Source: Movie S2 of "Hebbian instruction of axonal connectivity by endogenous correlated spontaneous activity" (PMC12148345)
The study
The authors image the superior colliculus (SC) of awake, head-fixed neonatal mice, before eye opening, to compare the activity of one retinal ganglion cell (RGC) axon with spontaneous retinal waves and with changes in that axon's branches over 2 hours.

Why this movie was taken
It is an example of the basic dual-colour two-photon calcium recording in an Ai162 mouse at postnatal day 8, without drug treatment. Left panel, green: GCaMP6s, the calcium signal of the sparsely labelled single RGC axon. Right panel, magenta: jRGECO1a, the calcium signal of the dense population of RGC axons in the same field. Both are shown as ΔF/F, scale 0 to 0.4. The white tracing overlaid in the first frame is the axon arbor; orange circle, central region of interest; red circle, distal region of interest (the red circle is identified from the figure legend, not the movie caption). R, L, M, C: rostral, lateral, medial, caudal. Recorded at 5.08 Hz, played at 5x; no clock or scale bar is visible in the first or last frame.

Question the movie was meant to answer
How does activity in the single axon relate, in time and place, to activity in the surrounding axons?

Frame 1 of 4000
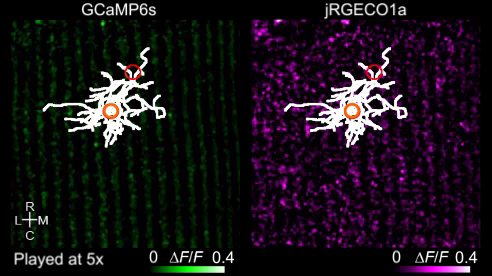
The system is the terminal arbor of one retinal ganglion cell in the superior colliculus of an awake P8 mouse, embedded among axons from many other ganglion cells. Before eye opening, the retina drives itself: at about this age, in other work, starburst amacrine cells release acetylcholine that recruits neighbouring ganglion cells into slow waves. Because the retina projects topographically, a retinal wave should reappear as a band of active axons sweeping across the colliculus. Spikes open voltage-gated calcium channels in the axons, so GCaMP6s reports when this axon fires and jRGECO1a when and where its neighbours do.

The traced arbor is dense at its core, around the central region of interest, and sends a few long, sparse branches outward, including rostral ones past the distal region. The experiment can therefore ask whether the population near each branch is active when the axon itself fires; Hebbian models predict that such agreement favours a branch's survival.

At this moment the population appears to be between waves: jRGECO1a shows only scattered, low-level flecks, with no coherent active front. GCaMP6s shows no clear response around the arbor, its regular stripes being background noise, although the tracing hides the branches themselves, so the axon's own silence is not yet established.

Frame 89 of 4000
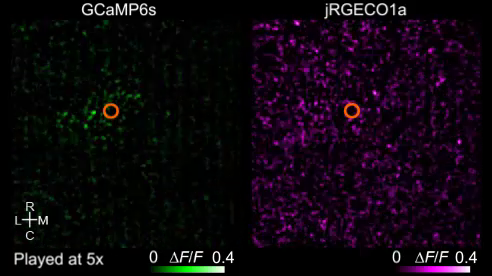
The population stays between waves: over roughly 17 s (if each movie frame is one recorded frame), jRGECO1a only flickers in scattered flecks, with no band of neighbouring axons brightening together. Waves are known to be separated by long pauses, often a minute or more, partly because starburst cells need time to recover after each one, so this quiet is expected.

With the tracing gone, the single axon can be judged directly. GCaMP6s shows faint puncta confined to the arbor's territory, mostly among the lateral branches and rostromedial to the core, while the central region of interest stays dark. Presynaptic boutons would give such a punctate pattern, so the axon may have fired a spike or two outside a wave. But a propagating spike should reach the core as well, and the signal is weak and patchy; brain movement or noise in the labelled branches could equally explain it. I would not yet call this a firing event.

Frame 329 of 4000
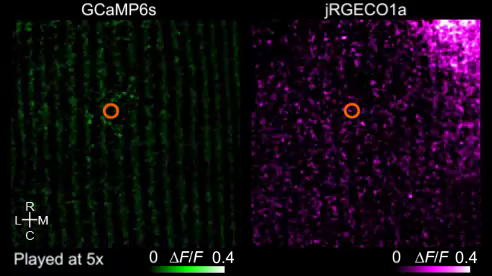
A retinal wave has now reached this part of the colliculus. After about a minute of scattered flicker, jRGECO1a rises steeply in the rostromedial corner, near the top of the scale, and more weakly along the medial edge. The whole change took only about 3 s (assuming one movie frame per recorded frame). Many neighbouring axons brightening together there fits a patch of ganglion cells bursting in unison. By the known mouse map (PMC3759449), those cells should lie temporal and ventral to this axon's own cell body. Whether the wave is advancing into the field or only grazing its edge is not yet clear.

The single axon has not joined in: GCaMP6s shows only faint specks around the arbor, beneath field-wide background stripes. Probably the wave has not reached its parent cell, as neither have the axons around its core brightened. About 7 s before this frame, with no wave in the field, GCaMP6s briefly outlined a row of branches, but the whole pattern sat well rostral of the traced arbor. Calcium entry cannot move branches, so the brain had shifted. Movement or noise is therefore likelier than isolated spikes for the weak puncta seen earlier.

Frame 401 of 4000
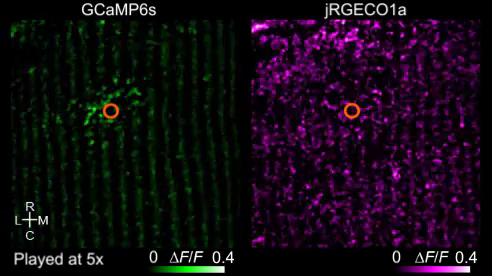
The wave advances rather than grazing the edge. From the rostromedial corner, jRGECO1a activity sweeps laterally across the rostral colliculus in about 7 s, as would happen if the wave crossed temporal retina from ventral toward dorsal. A second active patch rises medially and fades first. By about 12 s most axons have returned toward baseline, showing how brief the population's burst is at each site.

The front partly recruits the axons around the core. At about 6 s, those on its rostral side reach roughly 0.1 ΔF/F, while those on its caudal side rise only slightly, and neighbours of the distal region peak near 0.18. The single axon gives no GCaMP6s burst, so its parent cell probably lay at or just beyond the wave's edge, or received too little drive to fire. Under Hebbian models, active neighbours without matching firing would disfavour its rostral branches most.

GCaMP6s branches then brighten around the core, about 8 s after the front peaked nearby. The whole pattern is displaced rostrolaterally from the traced arbor, and flecks increase across the jRGECO1a field, so brain movement, rather than late firing, is the better reading.

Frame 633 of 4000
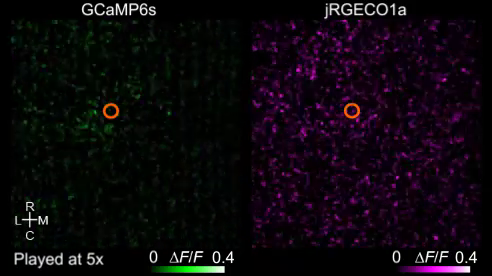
The population has fallen back to its resting state, and no second wave follows during about 46 s. The remaining rostral jRGECO1a activity is gone within about 8 s, leaving only scattered flicker, so the wave ended without spreading caudally past the core. In other work, starburst cells enter a slow afterhyperpolarization lasting tens of seconds after each wave, which confines the next one to retina not recently recruited (PMC4256014). The retina supplying this core was recruited only weakly and on one side, so it may be readier to join a later wave than the rostral retina.

The single axon stays quiet as well: the displaced GCaMP6s branches fade within a few seconds as the brain settles, leaving weak, shifting specks mainly lateral to the core. A fainter branch pattern shows again about 33 s in, also slightly rostrolateral of the arbor and without a population wave, so movement recurs in this awake pup. No response has yet tied this axon to a wave.

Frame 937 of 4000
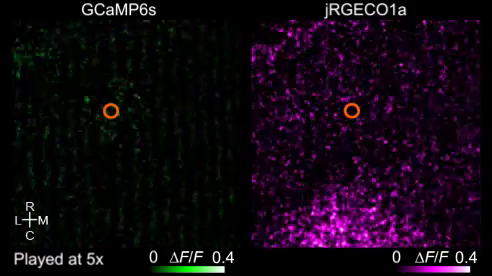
A second retinal wave enters the field from its caudomedial corner, just under two minutes after the first appeared rostromedially. jRGECO1a stays at scattered flicker for roughly 50 s. Caudomedial axons then brighten, and over about 8 s the active patch slides laterally along the caudal edge, broadening as the medial part quiets. By the known map, the wave runs through nasal retina from ventral toward dorsal. The first wave largely spared these caudal axons, which fits starburst refractoriness steering new waves into rested retina, although two waves cannot establish that.

The active patch has not reached the core, and GCaMP6s there shows only faint puncta, so the axon has not clearly joined.

Several times in this interval, most strongly about 20 s in and again just as the wave enters, GCaMP6s outlines branches around the core. Each time the outline is displaced rostrally from the traced arbor and gone in a second or two, and both channels smear at the rostrolateral corner. These are brain movements, not firing outside a wave.

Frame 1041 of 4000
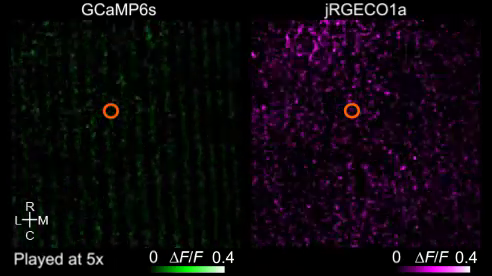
The second wave recruits this axon, giving its first convincing burst. From the caudal edge, jRGECO1a activity swings laterally, then turns rostrally and reaches the core in about 7 s, largely sparing medial axons. By the known map, it crosses from nasal toward temporal retina. GCaMP6s rises as the wave reaches the core and peaks about 9 s in, outlining much of the arbor in its traced position, as expected if spikes from the parent cell invade many branches and open calcium channels. The axon and its neighbours around the core are thus active together.

Neighbours of the distal region respond more weakly than those around the core, but peak within about 1.5 s of the axon's own peak, so in this wave the distal branches are matched in time too. The wave then passes into rostrolateral axons, beyond most of the arbor, while GCaMP6s fades. Hebbian models would favour the core branches here through stronger, not merely better-timed, neighbour activity.

Both signals are near baseline by 20 s. Rostral axons, active about two minutes earlier, respond again, so any refractoriness there has at least partly lifted.

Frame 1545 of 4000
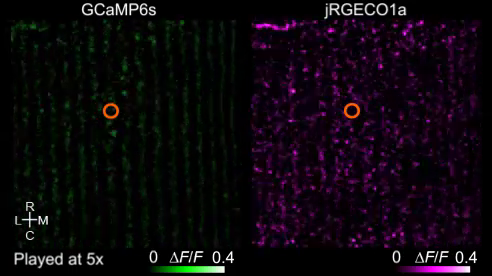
The retina's output to this field is quiet for most of the next 99 s. The residual rostral jRGECO1a activity fades within about 17 s. Then, about 90 s in, axons in the caudolateral corner brighten together to about 0.05 ΔF/F and fade within roughly 7 s without spreading. Neighbouring axons rising and falling together for that long fit a wave that only grazes the field, through dorsonasal retina by the known map. Waves that miss this patch of the map therefore help to explain its long silences.

The single axon does not join this edge activity or repeat its wave-linked burst. About 25 s in, GCaMP6s outlines branches displaced rostrally from the arbor, together with a rostrolateral streak, which is brain movement. About 33 s in, a few puncta appear just medial to the core without clear recruitment of nearby axons. They are too weak and local to establish firing outside a wave.

Now a narrow streak brightens in both channels at the rostrolateral edge, while the axons beside it stay at scattered flicker. A wave should recruit a broader patch, so brain movement at the field edge is likelier.

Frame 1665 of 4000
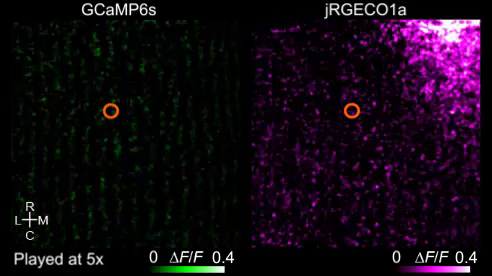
A third retinal wave enters rostromedially, about four and a half minutes after the first appeared in the same corner. Population axons stay at scattered flicker for roughly 20 s. Within the next 4 s, jRGECO1a saturates at the rostral edge and grades off caudally along the medial side, as expected if ventrotemporal ganglion cells, by the known map, have just begun bursting together. The second wave largely spared these medial axons, so their retina has probably had long to recover. Rested tissue could favour a new wave here, though a recurrent initiation site nearby would look the same.

The single axon stays silent: GCaMP6s shows no branch pattern, and jRGECO1a around the core remains at baseline. The wave has probably not reached its parent cell. Strong population activity without matching GCaMP6s also argues against signal leaking between channels.

The narrow rostrolateral streak disappears and returns without spreading, which further supports brain movement there.

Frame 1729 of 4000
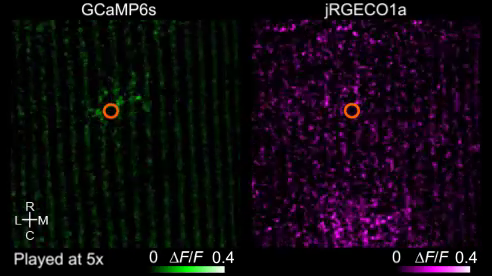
The third wave recruits the axon as it crosses its core, giving a second convincing burst. From the rostromedial corner, jRGECO1a activity spreads caudolaterally, reaches the core's edge in about 4 s and fills the surrounding axons by about 6 s. GCaMP6s stays dark while the rostral axons are near saturation, rises only with the core, is strongest at about 8 s and has mostly faded by 12 s. Its peak trails the neighbours' by about 1.5 to 3 s, perhaps through late spikes or GCaMP6s's slower kinetics.

The second wave crossed in roughly the opposite direction, so this axon's firing seems to depend on whether a wave reaches its retinal location rather than on direction. Direction does change which branches are well matched. Here the distal region's neighbours start about 2 to 3 s before those around the core, while the axon is still silent, and then peak together with them; in the second wave they rose after the core's. Under Hebbian rules, either mismatch at onset would favour the core branches.

A caudal patch is still active as the core quiets, so the wave is probably moving on into nasal retina, by the known map.

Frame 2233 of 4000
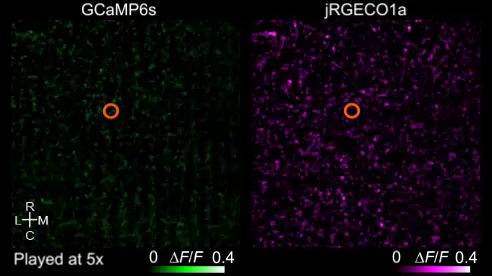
The retina's output to this field falls nearly quiet for about 99 s. The caudal axons that were still active as the core quieted are at baseline by about 17 s, and jRGECO1a then shows scattered flicker. About 69 s in, axons at the rostral edge, toward its medial side, brighten together to about 0.05 ΔF/F and fade over some 8 s without moving toward the core. This is probably the margin of a wave in temporal retina lying mostly outside the mapped field. The third wave crossed much of the field, but starburst afterhyperpolarization lasts only tens of seconds in other work (PMC4256014), so refractoriness alone need not explain the whole pause; waves may simply pass elsewhere.

The single axon gives no arbor-wide burst, either during this faint patch or without a wave. One short segment rostromedial to the core stays faintly bright in GCaMP6s at about 17 and 33 s, then fades. That is long for calcium left from the burst. Local calcium entry is possible, but slight brain movement across a well-labelled branch is likelier. The rostrolateral streak also recurs in jRGECO1a without spreading, consistent with movement rather than a wave.

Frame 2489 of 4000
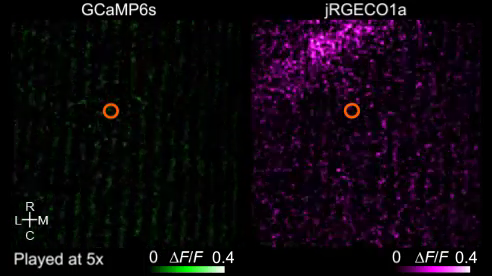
A fourth retinal wave has reached the rostral axons, about 2.7 minutes after the third first appeared. The population keeps to scattered flicker for roughly 42 s, then within about 8 s jRGECO1a brightens in a band from the rostral edge toward the lateral side. The rostromedial corner, where the first and third waves appeared, is near baseline, so this wave probably arrived by another route, although its path before this moment is unseen. By the known map, the bursting ganglion cells lie temporal, and partly dorsal, to this axon's parent cell.

The band stops short of the core, and the axon gives no arbor-wide GCaMP6s response. Faint puncta beside the core were already present 8 s earlier, so they are not clearly wave-driven. The rostral neighbours have now joined all four waves, the axon convincingly only two. If this wave also misses the core, Hebbian models would again count against the rostral branches.

The segment rostromedial to the core briefly brightened again during the quiet period, still more likely movement than firing.

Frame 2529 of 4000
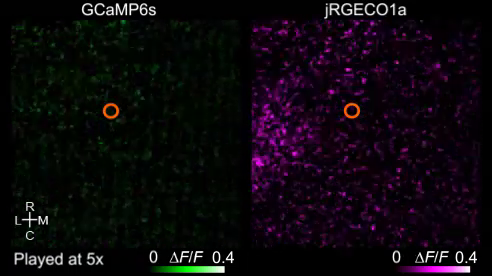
The fourth wave bypasses the axon's core, turning along the lateral side instead of crossing the arbor's center. The rostral-to-lateral jRGECO1a band strengthens within about 1.5 s and fades by 4 to 5 s. Axons at the lateral edge are then active, and the patch moves caudally past the level of the core while rostral axons quiet. By the known map, the wave is moving through dorsal retina from temporal toward nasal.

The third wave recruited both rostral and core axons within seconds of each other, so time since last activity alone does not explain why only the rostral ones rejoined. Local differences in starburst recovery or excitability probably set this boundary.

The axon shows no arbor-wide burst. A few GCaMP6s puncta brighten beside the core near the band's peak but are lost within about 1 s; a stray spike or movement could explain them. This wave therefore adds rostral neighbour activity without convincing firing of the axon, the mismatch that Hebbian models would penalize.

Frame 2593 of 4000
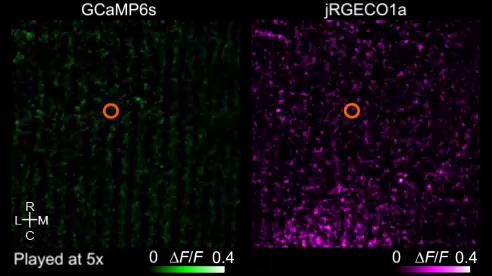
The fourth wave curves around the axon's core instead of crossing it. Within about 2 s, jRGECO1a strengthens in the lateral axons. Activity then moves caudolaterally by about 6 s, turns medially along the caudal field by 8 to 9 s, and fades to a weak patch at the caudal edge by 12.6 s. By the known map, the wave travels through dorsal retina toward nasal, then bends ventrally.

In the third wave, these caudal axons fired after the core, so they have had slightly less time to recover, yet they rejoin while the core does not. This again argues against recovery time alone setting the boundary. Starburst excitability or the wave's local momentum probably matters too.

The axon shows no arbor-wide burst, although background stripes could hide a weak response. Its firing thus seems to require recruitment of its own retinal location, not just a wave nearby. Late GCaMP6s puncta beside the core appear with the rostrolateral streak, so movement is likelier than firing.

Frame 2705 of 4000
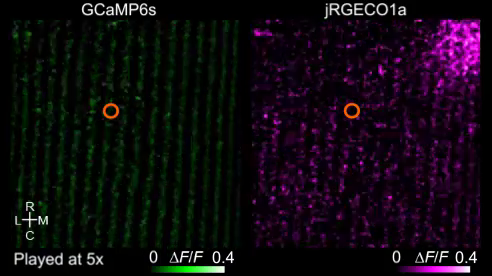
The fourth wave keeps circling the axon's core rather than ending at the caudal edge. jRGECO1a activity shifts into the caudomedial axons by about 7 s, weakens, then climbs the medial edge past the level of the core by 15 to 18 s. By the known map, it passes from nasal into ventral retina, then back toward temporal.

The weak front reaches the rostral end of the medial edge at about 19 to 20 s, and at 22 s the rostromedial axons flare, nearing saturation. No gap in space or time separates the two, so the flare is probably the same wave strengthening as it enters rested retina; those axons were near baseline when the fourth wave began. A separate fifth wave meeting it there remains possible, because the first and third appeared in this corner. The rostral axons beside it fired only about 40 s ago, so refractoriness may now limit spread that way.

The single axon shows no arbor-wide GCaMP6s burst, although strong stripes could mask a weak one. Activity on nearly every side without recruiting the core reinforces its dependence on local recruitment.

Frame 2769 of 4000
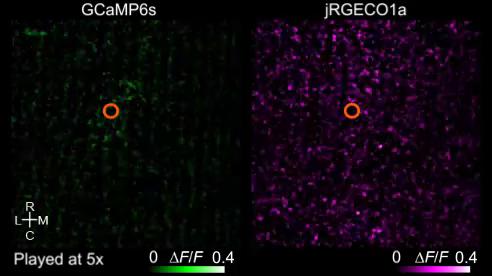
The axon joins a wave again, its third convincing burst, even though this wave appears to die out at its core. From the rostromedial corner, jRGECO1a activity spreads along the rostral edge within about 4 s, then turns caudolaterally and reaches the core's rostral border by about 6 s. GCaMP6s is then only beginning to rise in the rostromedial branches. By about 8 s, as the neighbours fade, it peaks around the core, at roughly half the size of the earlier bursts, and both signals are near baseline by 12.6 s. The first wave brightened the axons around the core at least as much, about 0.07 against 0.06 ΔF/F, without a burst. Recruitment at the core's margin is thus not sufficient by itself; the parent cell probably sits near the threshold of such partial recruitment.

Axons caudal to the core stay quiet. They fired within roughly the last 40 s, whereas the core had rested for over three minutes, which fits refractory retina halting the wave. But some rostral axons rejoin strongly after only about 45 s, so refractoriness limited rostral spread less than I suggested.

Neighbours of the distal region peak about 3 s before the axon, the timing mismatch that Hebbian models would penalize.

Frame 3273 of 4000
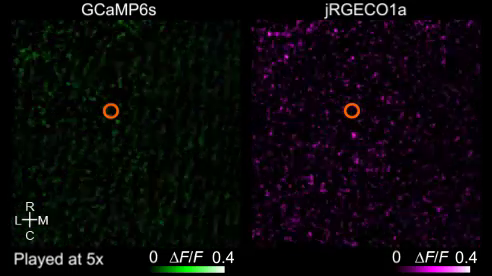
The retina's output to this field is nearly quiet again for about 99 s. jRGECO1a returns to scattered flicker after the last wave died at the core. That long episode had recruited axons on nearly every side and finally the core itself, so much of the matching retina was probably refractory at first. About a minute in, axons at the rostromedial corner brighten together to nearly 0.06 ΔF/F and fade over roughly 10 s without advancing. The first and third waves entered at this corner, so a wave in ventrotemporal retina has probably just touched the field; the cells it would next enter may be unrecovered, or it may have been heading elsewhere.

The single axon is quiet too. The last GCaMP6s puncta rostromedial and caudal to the core are no longer distinguishable by about 17 s, consistent with calcium clearance after its burst, and no arbor-wide response follows, either to the corner patch or later, though strong stripes at several moments could hide a weak one. Its convincing bursts remain confined to waves that reach its core, suggesting that wave input supplies most of its drive at this age.

Specks at the rostrolateral edge recur in both channels without spreading, still more likely brain movement than firing.

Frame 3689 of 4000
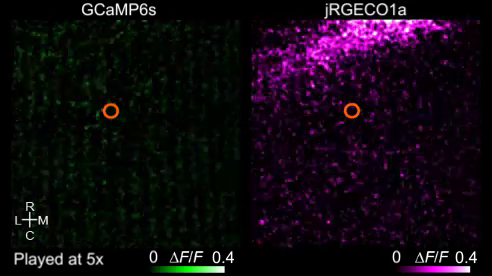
Another retinal wave is recruiting the rostral axons, about 3 minutes after activity last swept them, their longest rest so far. The population keeps to scattered flicker for nearly 80 s. Then, within about 4 s, jRGECO1a brightens in an oblique band from the rostral edge to the lateral side, near saturation at the rostral edge and ending sharply before the core. By the known map, ganglion cells in temporal retina are bursting. Long recovery may have helped make this response strong, though the wave's own strength could also explain it.

The single axon stays silent: GCaMP6s shows no branch pattern now, and jRGECO1a around the core is at baseline, so the wave has probably not reached its parent cell. Its rostral branches again lie near active neighbours without it firing. The fourth wave made a similar band and bypassed the core, while the third went on to cross it; both outcomes remain open.

About 15 and 38 s into the interval, GCaMP6s did outline branches with no population wave. Both outlines sat well rostral of the traced arbor, with specks in both channels at the rostrolateral edge, so these were brain movements rather than bursts outside a wave.

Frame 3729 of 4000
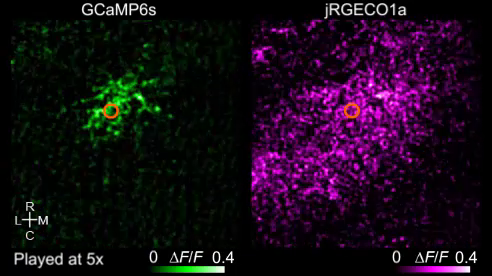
The wave crosses the axon's core this time, giving a fourth convincing burst. The rostral jRGECO1a band moves caudally, reaching the core's rostrolateral border by about 4 s and filling the surrounding axons by 6.5 s, while axons behind it quiet. By the known map, this is temporal retina handing activity to nasal.

GCaMP6s stays dark while only the rostral neighbours burst, appears within about 1.3 s as the core fills, and by 8 s outlines the core and its medial branches. Spikes from the parent cell have probably invaded the arbor together. The neighbours around the core remain active, so overlap is close here, whereas rostral branches again fire after their neighbours' peak, the mismatch Hebbian models would penalize.

The fourth wave began with a similar band yet bypassed this core after nearly as long a rest. Recovery may have helped now, but wave strength or local excitability probably matters too. Caudolateral axons are already active, so the wave is moving on.

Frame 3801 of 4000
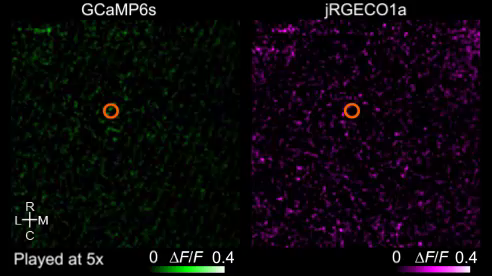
The wave runs on past the axon's core and leaves the field caudally, ending this burst. The oblique jRGECO1a band still covers the core at about 2.4 s. By 4.7 s it has moved into the caudal and caudomedial axons, by 7 to 9 s it is confined mainly to the caudal edge, and by 12 s it is nearly gone. By the known map, the wave is continuing into nasal retina.

These caudal axons had rested for more than three and a half minutes. The previous wave died at the core when they had fired only about 40 s before, so this crossing strengthens the case that refractory retina stopped that one.

At about 13 s, as the caudal axons quiet, a small group at the rostromedial corner brightens weakly, well apart from the departing wave. Another wave may be touching the field there.

GCaMP6s stays bright around the core to 2.4 s, keeps a few puncta at 4.7 s after the neighbours there have quieted, and is almost lost by 7 s. Slower GCaMP6s decay could explain this short tail without extra spikes. The axon does not fire again as the caudal or corner axons brighten, so its output remains tied to the wave's passage over its own core.

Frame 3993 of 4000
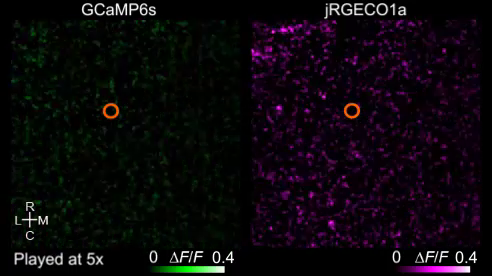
The retina's output to this field returns to rest: the weak rostromedial patch fades within about 5 s, and no further wave arrives in the last 38 s or so. Neighbouring axons show only scattered jRGECO1a flicker. The last wave crossed from the rostral to the caudal edge, so much of the matching retina is probably still refractory.

The single axon gives no arbor-wide burst. A few GCaMP6s puncta caudal to the core appear about 31 s in and are lost by 38 s. jRGECO1a flecks increase there too and the stripes are strong, so movement or noise is likelier than firing. The rostrolateral specks still recur without spreading.

Over about 13 minutes, all four convincing bursts came as a wave recruited axons around the core, while waves that passed around the core or touched the field's edge evoked none. The rule is not strict: the first wave partly recruited the core's neighbours without a burst. Across the recording, the axon's GCaMP6s follows jRGECO1a best at the core and less well at the distal region, about 0.85 against 0.6 at the best lag of 1.4 to 2.8 s. Hebbian models would therefore disfavour the distal branches, but this recording cannot show branch fate.

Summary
Before eye opening, the retina drives itself. Waves of ganglion cell bursting reach the colliculus through a topographic projection, so jRGECO1a shows them as moving bands of active axons. Times assume one movie frame per recorded frame. Waves entered rostromedially at about 62 s, caudomedially at 176 s, rostromedially at 325 s, rostrally at 485 s and rostrally at 723 s. Rostromedial axons flared at 532 s, probably as the fourth wave circled back. Fainter patches touched the field's edge at about 296 s (caudolateral), 409 s (rostral), 604 s and 746 s (both rostromedial), probably waves passing mostly outside. Pauses of two to three minutes outlast the tens of seconds of starburst afterhyperpolarization known from other work (PMC4256014), so they probably also reflect waves starting elsewhere.

The single axon gave four convincing GCaMP6s bursts, peaking near 193, 336, 540 and 734 s, each as a wave recruited axons around its core. Many branches brightened together for several seconds, as expected if spikes from the parent cell invade the arbor. The wave that went around the core, at 485–530 s, and the edge patches evoked no convincing burst. The first wave brightened the core's rostral neighbours by 70 s, also without one. Rostral axons joined every main wave, so the rostral branches often had active neighbours while their own axon stayed silent.

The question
The movie answers it largely. In time, the axon bursts when a wave recruits axons around its core, from either direction, and its GCaMP6s peaks up to about 3 s after theirs: frames 937–1041 (caudal entry), 1665–1729 and 3689–3729 (rostral entries). At 2705–2769 the response is about half as large, at the wave's margin. Partial recruitment is not sufficient, since the first wave (329–401) was at least as strong around the core without a burst. In space, GCaMP6s correlates best with jRGECO1a at the core, about 0.85 at a lag of 1.4 s, against about 0.6 at the distal region even at its best lag, and near 0.1 in caudal and medial axons. Distal neighbours peak about 3 s before the axon in three bursts and almost with it in the second wave; they also fire without it. These values come from display intensities sampled every 1.4 s, dominated by four bursts. Firing outside waves was not established: the brightest branch outlines between waves are displaced from the traced arbor, so they are brain movement, and stripes could hide weak responses. One arbor cannot show branch fate.

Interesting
1. The 485 s wave circles the core, returning rostromedially by 532 s. Activity is continuous from step to step along the caudal and medial edges. Retinal excitability or refractoriness may steer waves along curved paths. I am fairly sure of the path, less that the final flare is the same wave, since another could have met it there. Wider-field imaging of the colliculus or retina, with starburst recovery measured, would test this.

2. The wave near 540 s stopped at the core, beside caudal axons active about 40 s earlier; at 734 s, after long rest, a wave crossed them. Refractory retina could set the boundary, but some rostral axons rejoined strongly after about 45 s. My confidence is moderate to low. Mapping each site's rest time against recruitment over many waves would test it.

3. Similar partial recruitment around the core gave no burst at 70 s but a weak one at 540 s. The parent cell may sit near threshold at a wave's margin, or the two fronts may have crossed slightly different retina. My confidence is low with one example of each; many marginal waves, or recording the parent cell's spikes, would test it.

4. GCaMP6s outlasts neighbouring jRGECO1a in some bursts (1729, 2769). Late spikes are possible, but slower indicator kinetics are likelier; jRGECO1a has a half-decay of about 0.4 s in mouse cortex (PMC4846379). My confidence is low to moderate. Swapping the indicators, or recording spikes alongside imaging, would separate these.

